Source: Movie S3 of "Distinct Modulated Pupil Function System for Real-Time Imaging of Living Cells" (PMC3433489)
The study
The authors build a microscope add-on, DiMPS, that uses liquid-crystal mirror arrays to mask the light in the Fourier plane of the detection path, and test it on beads and cells. In its subtractive mode, siDiMPS, two images taken through different masks are subtracted from each other.

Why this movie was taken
It is a live-cell GFP test of siDiMPS against conventional microscopy. Living mouse fibroblasts (L cells) overexpressing E-cadherin fused to EGFP were plated on glass coated with E-cadherin, to mimic cell-cell adhesion, and viewed near the glass at 25°C. Brightness reports E-cadherin-EGFP. Single panel: grey frames should be conventional images; yellow frames are siDiMPS images (yellow is display colour, not a second marker). Each image averages 100 exposures of 30.28 ms (0.3 Hz overall). Pixel size 43.2 nm, so the frame is about 17 × 11 µm. Only 6 frames, no clock; it is not stated whether successive frames show the same cell, so changes between frames may not be movement over time.

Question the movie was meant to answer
How does the distribution of E-cadherin-EGFP at the glass-facing membrane appear with each imaging method?

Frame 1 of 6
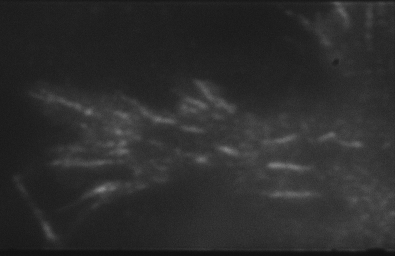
The E-cadherin-EGFP on the underside of this L cell is already gathered into elongated clusters, suggesting that the cell has established cadherin adhesions to the coated glass. L cells normally have little or no cadherin of their own, so adhesion of this type depends on the introduced protein. In the presence of calcium, its extracellular domain binds E-cadherin on the opposing surface (PMC7552386), here the glass standing in for a neighbouring cell. Its cytoplasmic tail binds β-catenin, which links through α-catenin to actin, so myosin tension can gather and stretch the clusters.

The streaks, roughly 1–3 µm long, lie mostly along the axis of a tapering extension and fan out toward its tip and edges, as expected if actin bundles pull on them. In other cells, E-cadherin strands of this kind lie along straight actin bundles and need myosin II to form (PMC2779654). Actin is unlabelled here, so that is inference, and some streaks could be membrane folds or thin protrusions. Shorter puncta between them are probably smaller clusters. The haze, broader toward the cell body, likely combines unclustered membrane E-cadherin with fluorescence from vesicles and membrane above the focal plane.

One streak about 3 µm long lies beyond the tip, set steeply across the extension's axis, and a second group of streaks lies off the extension's flank; either may belong to another cell or another lobe.

This appears to be a conventional image. One frame cannot show whether adhesions are growing or dissolving.

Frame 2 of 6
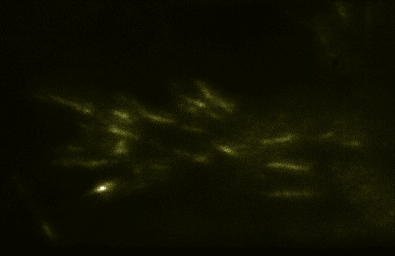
The same cell's E-cadherin clusters stay in place: the main streaks along the extension keep their positions and angles to within about 0.1 µm, as expected of cadherin held by ligand on the glass rather than drifting freely in the membrane. The interval is unknown and may be only seconds. In other cells, strands of this kind crept at roughly 0.2 µm per minute (PMC2779654), which could pass unnoticed over half a minute, so this says little about long-term stability.

This is apparently the siDiMPS image, so the overall dimming is not loss of E-cadherin. The haze toward the cell body falls more than the main streaks, which fits diffuse or out-of-focus protein, though subtraction can also suppress faint membrane signal. One cluster near the edge of the tip now stands out, its contrast about doubling while most main streaks change far less, probably because its E-cadherin is dense and compact; sudden recruitment cannot be shown across a change of method. The outlying streaks drop to about half their earlier contrast, and the one beyond the tip keeps little more than its dense end. They may lie off-focus or be poorly transmitted near the edge of the field.

Among the tip puncta, some now look like short oblique streaks, so small rearrangements or sharper contrast are both possible.

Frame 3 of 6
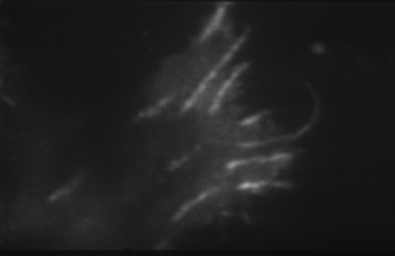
This appears to be a different cell, or another region of one, so the new layout is not a rearrangement over time. Here the cell has gathered E-cadherin-EGFP mainly near a broad, spread margin, with only a few fainter streaks farther in. The longest is nearly 5 µm. Most lean the same way, turning over about 50–60°: steepest at one end of the margin and nearly perpendicular to its middle. The fan is only partly radial, because the lowest streak runs almost parallel to the edge beside it. In other cells, E-cadherin strands set at an angle to the cell edge coincide with straight actin bundles and need myosin II (PMC2779654); the same probably happens here, though actin remains unlabelled.

Several streaks are beaded, perhaps rows of smaller clusters along one bundle. Some are brightest at the cell-side end and thin outward, as if cadherin accumulates at the roots of protrusions; another is dense at that end but brightens again near the margin. One thin, curved process continues from a streak inside the margin and loops beyond it, probably a filopodium or retraction fibre; its bend suggests it is not pulled straight. Between streaks, fainter haze fits unclustered membrane cadherin plus out-of-focus signal in this conventional image. Growth or retraction cannot be judged yet.

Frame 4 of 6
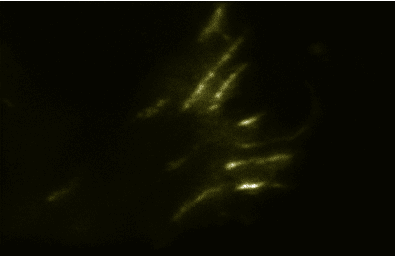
This cell's E-cadherin-EGFP appears most concentrated in a few compact clusters just inside the spread margin, consistent with adhesions held on the glass-bound cadherin. The main streaks keep their places and angles from the conventional image, so no growth or retraction is evident, though the interval is unknown.

In this apparent siDiMPS image, two lower streaks stay brightest at their cell-side ends. The outer part of one fades strongly, while the other keeps a second dense stretch near the margin, so cadherin enrichment at protrusion roots fits the first streak better than the second. Inward actin flow, opposed by ligand on the glass, could pack clusters at such roots; closer contact or better focus could also contribute. The beads along the two upper streaks, about 0.4–1 µm apart, sit where they sat in the conventional image, including the punctum at one inner end that now looks separate. That favours real rows of smaller clusters, seen more sharply, over noise or a rearrangement.

The looping process dims but can still be traced. Haze between the streaks survives at reduced strength, which fits unclustered cadherin near the glass, whereas haze farther into the cell falls more. The process probably carries sparse cadherin or lies off the glass, but subtraction may also hide weak membrane signal, so this is not evidence of retraction.

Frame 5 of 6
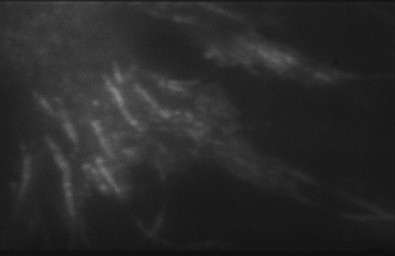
This is apparently a third cell or region, again in a conventional image, so the layout is not a rearrangement of the last one. Here the cell organises E-cadherin-EGFP differently by region. Across its broad lobe it forms discrete streaks, roughly 1–4 µm long, whose angles turn through about 90° from one side to the other, broadly following the curving edge. That fan suggests each adhesion is aligned by local actin tension rather than by one axis shared across the cell.

In the tapering arm beside the lobe, E-cadherin is fainter and forms a patchy mesh that narrows into thin strands. The arm may hold fewer mature adhesions, with signal from folded membrane or vesicles, or it may lie slightly off the glass. The inward-curving edge between lobe and arm fits membrane under tension between anchored points. Fine strands leave the cell on either side of this notch and converge on one point outside it, as if sharing an anchor there; they are probably retraction fibres or filopodia, though no retraction is seen.

Haze away from the margin probably marks thicker cell body. A separate arm on the far side of the cell could belong to a neighbour.

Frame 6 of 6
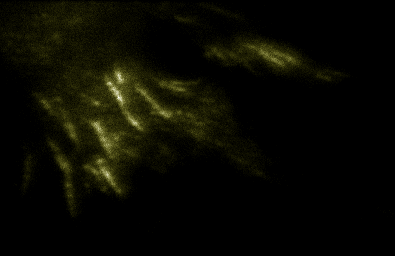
The cell holds its E-cadherin-EGFP in the same fanned clusters across the lobe: the main streaks keep their places and angles, as expected of cadherin bound to ligand on the glass. This is apparently the siDiMPS view of the same cell, so brightness cannot be compared directly and no growth or loss is evident.

The longest central streak shows two dense segments joined by a weaker waist more clearly than in the conventional image, where the same dip was already present. That supports the idea that smaller clusters line up along one probable actin bundle. One round punctum beside the lowest central streak nearly disappears while that streak stays strong, yet another round punctum farther in gains contrast. The first may be a vesicle above the membrane or a weak cluster lost in subtraction; the second is more likely dense cadherin in focus.

The tapering arm keeps faint signal at its base, but its distal strands and the converging strands below the lobe vanish. This fits sparse or off-glass cadherin, though much of the image now sits at the black floor of the display, which would hide weak signal. The separate arm retains parallel strands, so it probably has denser cadherin near the glass. The outermost streak beside the lobe also fades, perhaps partly from uneven detection. Some haze over the cell body survives, so part of it may be unclustered cadherin near the glass.

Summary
These L cells use E-cadherin-EGFP to grip glass that stands in for a neighbouring cell. In other work, the cadherin's outer domain binds its partner in a calcium-dependent way (PMC7552386), while β- and α-catenin link its tail to actin. Myosin tension on straight actin bundles is thought to turn dot-like clusters into aligned strands (PMC2779654).

All three fields show elongated clusters, arranged differently: along and fanning from a tapering extension (frames 1–2), a partly radial fan near a spread margin (frames 3–4), and a fan turning through about 90° across a lobe beside a sparsely clustered arm (frames 5–6). The alignment probably follows actin bundles, but actin is unlabelled.

Within each pair, the main streaks keep their places and angles to within about 0.1 µm, as expected of cadherin held by the coated glass. Brightness changes coincide with the change of imaging method, and elapsed times are unknown. The movie therefore shows how adhesions are organised, but not how they grow, turn over or dissolve.

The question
The movie answers this partly. Conventional images (frames 1, 3 and 5) show glass-facing E-cadherin as streaks and puncta within haze, probably a mix of unclustered membrane cadherin and out-of-focus protein. In siDiMPS (frames 2, 4 and 6), the same main clusters stand out roughly two to four times better against the haze, and most measured streaks look about 10–20% narrower. Beads and dense ends already present in the conventional images become easier to see.

Faint processes and outlying clusters weaken or vanish, while some haze survives between the streaks in frame 4 and over the cell body in frame 6. Lost signal does not prove that a structure was off the glass: subtraction and the dark display can hide weak signal, and clusters near the edge of the field tend to gain less. Without TIRF or an independent membrane label, it remains unclear which haze was truly out of focus.

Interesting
1. Some streaks are beaded, with bright spots roughly 0.4–1 µm apart (frames 3 and 4). Small cadherin clusters may line up along one actin bundle. I am fairly sure of the beading, because the beads match in both images, but not of its cause; membrane folds could contribute. Super-resolution imaging with labelled actin and α-catenin would test it.

2. Two lower streaks are densest at their cell-side ends (frames 3 and 4), although one has a second dense stretch near the margin. Inward actin flow may pack cadherin at the roots of protrusions. My confidence is low, since closer glass contact could look similar. Photobleaching each end, then inhibiting myosin or Arp2/3, while monitoring membrane height would help separate these explanations.

3. A streak about 3 µm long lies beyond the extension's tip at a different angle, brightest at one end (frame 1); mainly that dense end remains in frame 2. It may belong to another cell, or be cadherin-rich membrane left behind. My confidence is low. A membrane dye and long time-lapse would show whether it is connected to a cell.

